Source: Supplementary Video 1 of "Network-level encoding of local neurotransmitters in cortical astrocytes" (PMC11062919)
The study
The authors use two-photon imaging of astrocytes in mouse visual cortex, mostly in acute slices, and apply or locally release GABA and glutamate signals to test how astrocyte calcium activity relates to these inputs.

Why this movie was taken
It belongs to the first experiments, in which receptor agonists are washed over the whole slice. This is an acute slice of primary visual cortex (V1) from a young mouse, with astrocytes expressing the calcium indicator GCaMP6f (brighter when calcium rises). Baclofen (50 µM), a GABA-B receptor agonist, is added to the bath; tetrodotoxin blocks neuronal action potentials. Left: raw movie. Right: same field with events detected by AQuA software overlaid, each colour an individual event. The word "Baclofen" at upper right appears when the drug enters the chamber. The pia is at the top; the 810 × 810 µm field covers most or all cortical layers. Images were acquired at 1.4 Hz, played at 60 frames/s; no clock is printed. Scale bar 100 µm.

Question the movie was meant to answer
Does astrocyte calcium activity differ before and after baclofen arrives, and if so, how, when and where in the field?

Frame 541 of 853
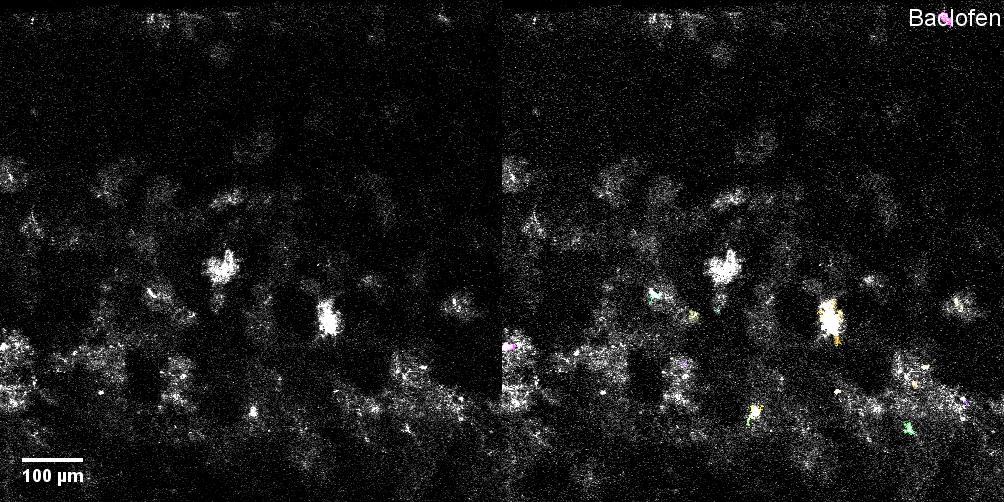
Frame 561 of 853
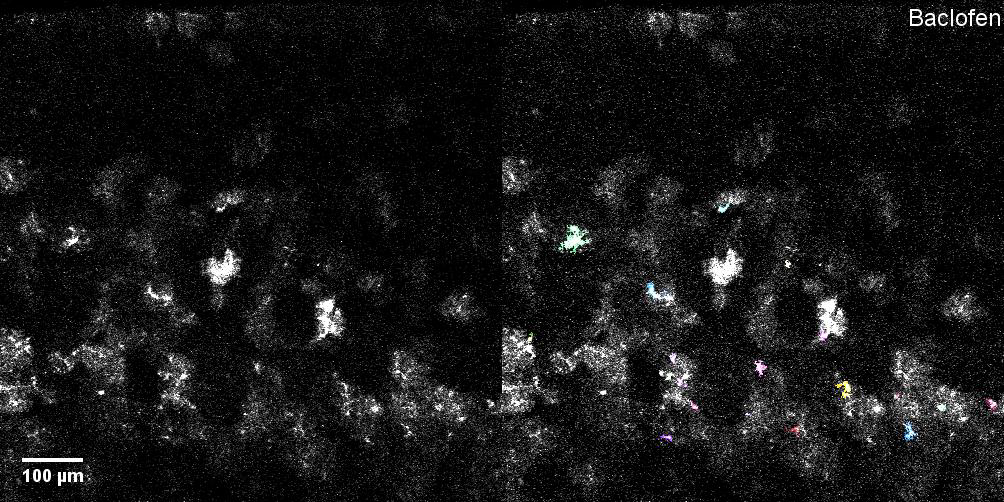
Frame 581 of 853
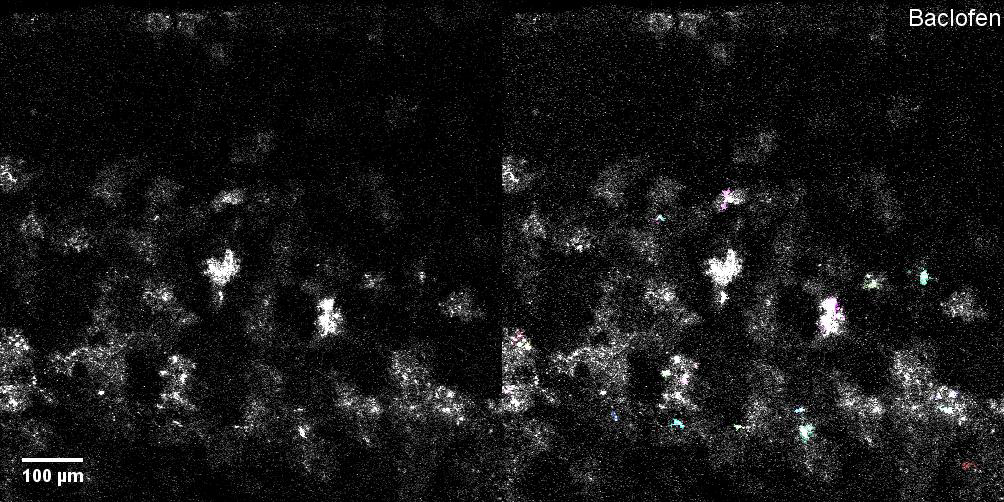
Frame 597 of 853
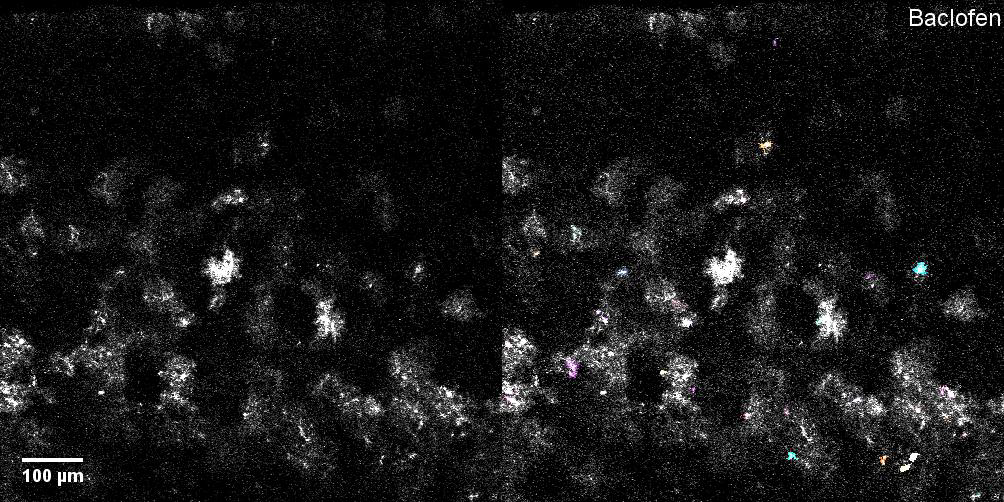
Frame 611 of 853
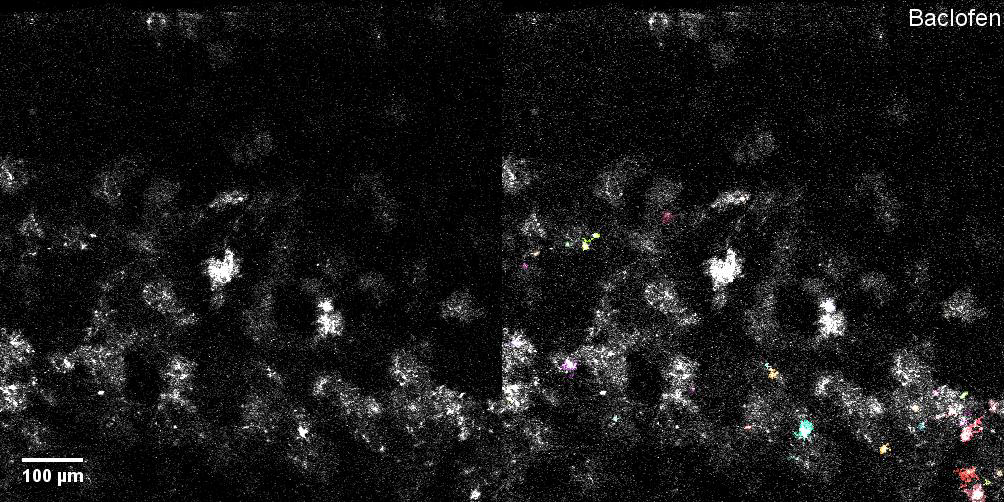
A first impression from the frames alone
Sustained response without synchrony or fade, carried by event rate. Seen: sites rise to about 20 active at a time after a lag of tens of seconds and stay there until the end, with no field-wide front. The notes find starts five to six times more frequent, while typical duration stays about 4 s. Inference: tonic GABA-B drive may be encoded as the rate of stereotyped local releases, a steady-state code unlike the transient, near-synchronous companion mGluR response.

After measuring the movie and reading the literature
Baclofen triggers steady astrocyte calcium flickers, mostly unsynchronised
In one brain-slice movie, baclofen made small, brief astrocyte calcium flickers about six to seven times more frequent for the rest of the recording, with no strong coordination across the field, and the paper already plots most of this.

The idea of a steady-state code cannot be tested with these files. It needs event rate against dose, low-dose glutamate-agonist movies and washout, and none is available. What follows comes from one baclofen movie.

Astrocytes in this slice respond to baclofen by flickering more often. Event starts climb about 30 s after the drug label at frame 465 and level off at about 80-120 s. They then run at 6.7 times baseline (133 events before, 484 at the plateau; 95% CI 5.6-8.3) without a downward trend. Of 91 small regions with at least three events, 83 became more active and 8 less. A separate detector on the raw panel agrees, with almost no inverted events and drift of at most 0.2 pixels.

Frequency carries most of the response, but not all. Duration is unchanged (mean ratio 1.04). Mean area is 31% larger and relative amplitude 21% lower. Large events rise from 5 of 133 to 33 of 273, then fall to 15 of 338, so that part does fade. The response is also weaker in the upper part of the field, even at matched brightness.

I found no strong synchrony. Coincident starts among the 484 plateau events match time-shuffled data at every distance from 25 to 900 um. Planted synchrony shows that this test would catch pairing of about 20% of events but not of 10%, so weak coupling remains possible. One alternative null during the rise gave excess coincidence, probably an edge effect. Regional correlations of 0.24-0.37 appear during the glutamate-agonist rise in the same field. First responses show a weak left-right gradient (p=0.02) but no depth gradient once brightness is held constant.

The contrast with glutamate receptors may reflect strength or agonist choice. At 5 uM, t-ACPD gives no increase in area, duration or propagation, and the selective agonist LY379268 raises event frequency about as much as baclofen; yet 100 uM baclofen does not become t-ACPD-like. 'Transient' also depends on event detection, because fluorescence after t-ACPD is still 34% up at the end.

The paper already states and plots the delayed, lasting response and the unchanged event features. I found no synchrony measurement there. Frequency encoding is established. Other regions showed synchronous baclofen responses without a lasting rise. What remains is a limited independence statistic from one slice.

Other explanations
1. Weak versus strong drive, or agonist choice, rather than receptor-specific coding (~65% as reason for the baclofen/t-ACPD contrast). For: at 5 uM t-ACPD shows no rise in field active, area, duration or propagation (Fig. 1e-h; no difference from baclofen, Supp. Table 2); LY379268 raises Ca peaks/min about as much as baclofen (Ext. Data 1k). Against: 100 uM baclofen still does not look like t-ACPD. Untested: whether low t-ACPD is sustained or asynchronous.
2. Slow, uneven drug entry broadens first responses (~25% contribution). For: 44-194 s spread, weak left-right latency gradient (p=0.02). Against: t-ACPD filled the same field in 34-56 s.
3. Detector, focus or baseline artefact (<5%). Against: raw detection agrees, few inverted events, drift <=0.2 px. For: an unexplained 3% dip in bright-pixel mean around drug entry, opposite in sign.
4. 'Transient' mGluR response is partly an event-detection effect: raw fluorescence ends +34% while coloured events are back near baseline, 40.7 vs 36.9/min. So the sustained/transient contrast is softer than counts suggest.
5. Hidden weak coupling (<10-20% of events): not excluded (power test).
6. Indirect action through other cells: TTX blocks spikes only; not excluded (~15%).

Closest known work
Nearest: PMC11062919 (source, opened): same drug, slice type and sustained frequency rise with unchanged features; what is left is only the synchrony/independence statistic in one movie.
PMC4173292 (opened, passages): baclofen/GHB give 'robust and synchronous' transients in VTA/thalamus with TTX; 3 min pre-exposure does not raise and 15 min reduces spontaneous activity. Same receptor, opposite synchrony and persistence; other region, dye, 5 s sampling.
PMC12257579 (opened, passages): 200 uM baclofen gives large prefrontal astrocyte transients with rundown on repeat.
PMC5758790 (opened, passages): interneuron stimulation raises active sites and event frequency, microdomain amplitude unchanged; different stimulus.
PMC10754692 (opened, passages): agonist concentration encoded in Ca spike frequency, astrocyte interval CV up to 0.94; the general principle.
PMC8451082 (opened, passages): Gi-DREADD did not raise astrocyte events in hippocampus.
PMC5057345 (Mariotti 2016, GABA evokes long-lasting Ca2+ oscillations in cortical astrocytes): tried, not openable; known only by title and citation.

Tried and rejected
Drift, repeated frames, saturation, display scaling as causes: rejected. Strong travelling front: rejected; depth gradient vanishes at fixed brightness, weak left-right gradient remains. Rhythm at single sites: interval CV 0.72 vs 0.81 random, 31 sites, no clear rhythm. Suppression under 25 um (31 vs 46+-6 pairs): dropped, touching blobs merge. Jitter null in the rise (z up to 4.6): probably an edge effect, but reported as against. t-ACPD blob features after 50 s: unreliable on a raised baseline. Uncaging movies as replication: rejected.

